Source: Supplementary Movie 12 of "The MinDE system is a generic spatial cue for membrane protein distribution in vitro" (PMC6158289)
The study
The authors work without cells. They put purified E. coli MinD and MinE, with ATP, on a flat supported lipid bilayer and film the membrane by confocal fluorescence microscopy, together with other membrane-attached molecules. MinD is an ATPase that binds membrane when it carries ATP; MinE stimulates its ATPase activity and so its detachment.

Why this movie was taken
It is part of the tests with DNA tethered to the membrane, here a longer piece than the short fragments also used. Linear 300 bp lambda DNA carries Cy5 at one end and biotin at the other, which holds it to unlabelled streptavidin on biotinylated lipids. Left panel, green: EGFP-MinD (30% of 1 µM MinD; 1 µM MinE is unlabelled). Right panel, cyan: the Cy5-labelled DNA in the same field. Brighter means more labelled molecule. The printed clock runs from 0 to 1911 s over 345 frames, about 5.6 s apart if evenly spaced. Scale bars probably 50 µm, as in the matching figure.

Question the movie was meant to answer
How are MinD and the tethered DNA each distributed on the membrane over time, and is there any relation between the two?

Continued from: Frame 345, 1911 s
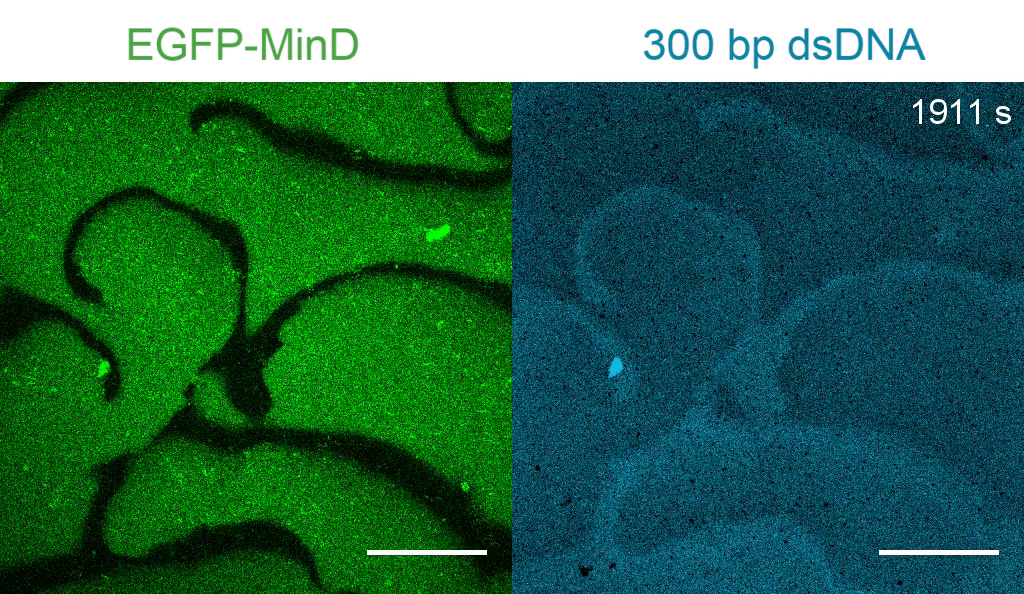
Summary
MinD and MinE run an ATP-powered attachment–release cycle. In earlier work, MinD-ATP binds membrane cooperatively and recruits MinE, which triggers hydrolysis and detachment. Here sparse MinD left nearly the whole membrane by about 16 s, slightly earlier around an aggregate, and reloaded by 33–38 s. From 61–83 s release began around the aggregate and in scattered clearings, so the field lost synchrony; leftover islands then released while the rest refilled. By 372 s a much denser MinD layer was crossed by recurring clearings; by 716 s these had joined into travelling bands, and by 1400 s into long, roughly parallel ones. At 1667–1911 s curling wave tips turned irregularly near the aggregate. The kymograph supports this, showing early branching, meeting fronts, then regular tilted stripes after roughly 400 s. Release fronts mostly moved at 0.6–1.1 µm/s, with brief surges near 2 µm/s and MinD refilling gradually behind them. The tethered DNA began almost uniform, then became modestly brighter in MinD-poor membrane and dimmer under dense MinD, swinging by roughly 20–25% each cycle.

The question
The movie answers clearly on distribution: MinD and the DNA form opposite, moving patterns. The DNA is spatially even while MinD is sparse (0–61 s), apart from a fixed 4% deficit under static MinD patches. It shows a first weak moving opposition at 72–83 s, and mirrors the MinD-poor clearings and bands to the end. Exclusion is partial, since DNA remains under dense MinD. Net displacement is at most a few percent and cannot be told from uneven bleaching. The study's films of labelled streptavidin alone and of 30 bp DNA look different: there the passenger also builds lasting large-scale unevenness of 10–20%. In the streptavidin film the anchor without DNA is already brighter where MinD is low, so the DNA may simply follow its anchor. A later review reports the same for streptavidin and for anchored DNA, and no recruitment of DNA to MinDE waves (PMC6803595). The mechanism stays open: MinE and streptavidin are unlabelled here, and this movie has no no-ATP control. Overall DNA dimming may be bleaching or loss.

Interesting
First, the period stays near 80–84 s from 300 to 1400 s while MinD density rises and the geometry changes, then shortens to about 76–79 s once curling waves organise around the aggregate. Local reaction and nucleotide-exchange rates may set it, with wave sources adding a smaller effect. I am confident of the timing, not the cause; varying MinE concentration or using MinD hydrolysis mutants would test it.

Second, the original aggregate starts, relays or breaks waves in most cycles, whereas the bright MinD deposit that appears abruptly near 430 s lets waves pass almost undisturbed and slowly gains a faint DNA excess. The aggregate may alter local MinD–MinE balance, or may simply be an obstacle. I am moderately sure of the difference; labelled MinE and patterned inert obstacles could separate these explanations.

Third, the DNA keeps falling by about 10% while MinD is already at its plateau, and is lowest just before release. Displacement may be slow because the tethers diffuse slowly, or MinE, known to accumulate toward the wave's rear (PMC6803595), may add to it. Also, the DNA signal rose by nearly 2% over the whole field when MinD first left, which sideways displacement cannot easily explain; dye surroundings, DNA height or illumination may contribute. The first pattern is clear, its cause open; FRAP, labelled MinE, different DNA lengths and a dye at the anchored end would discriminate.

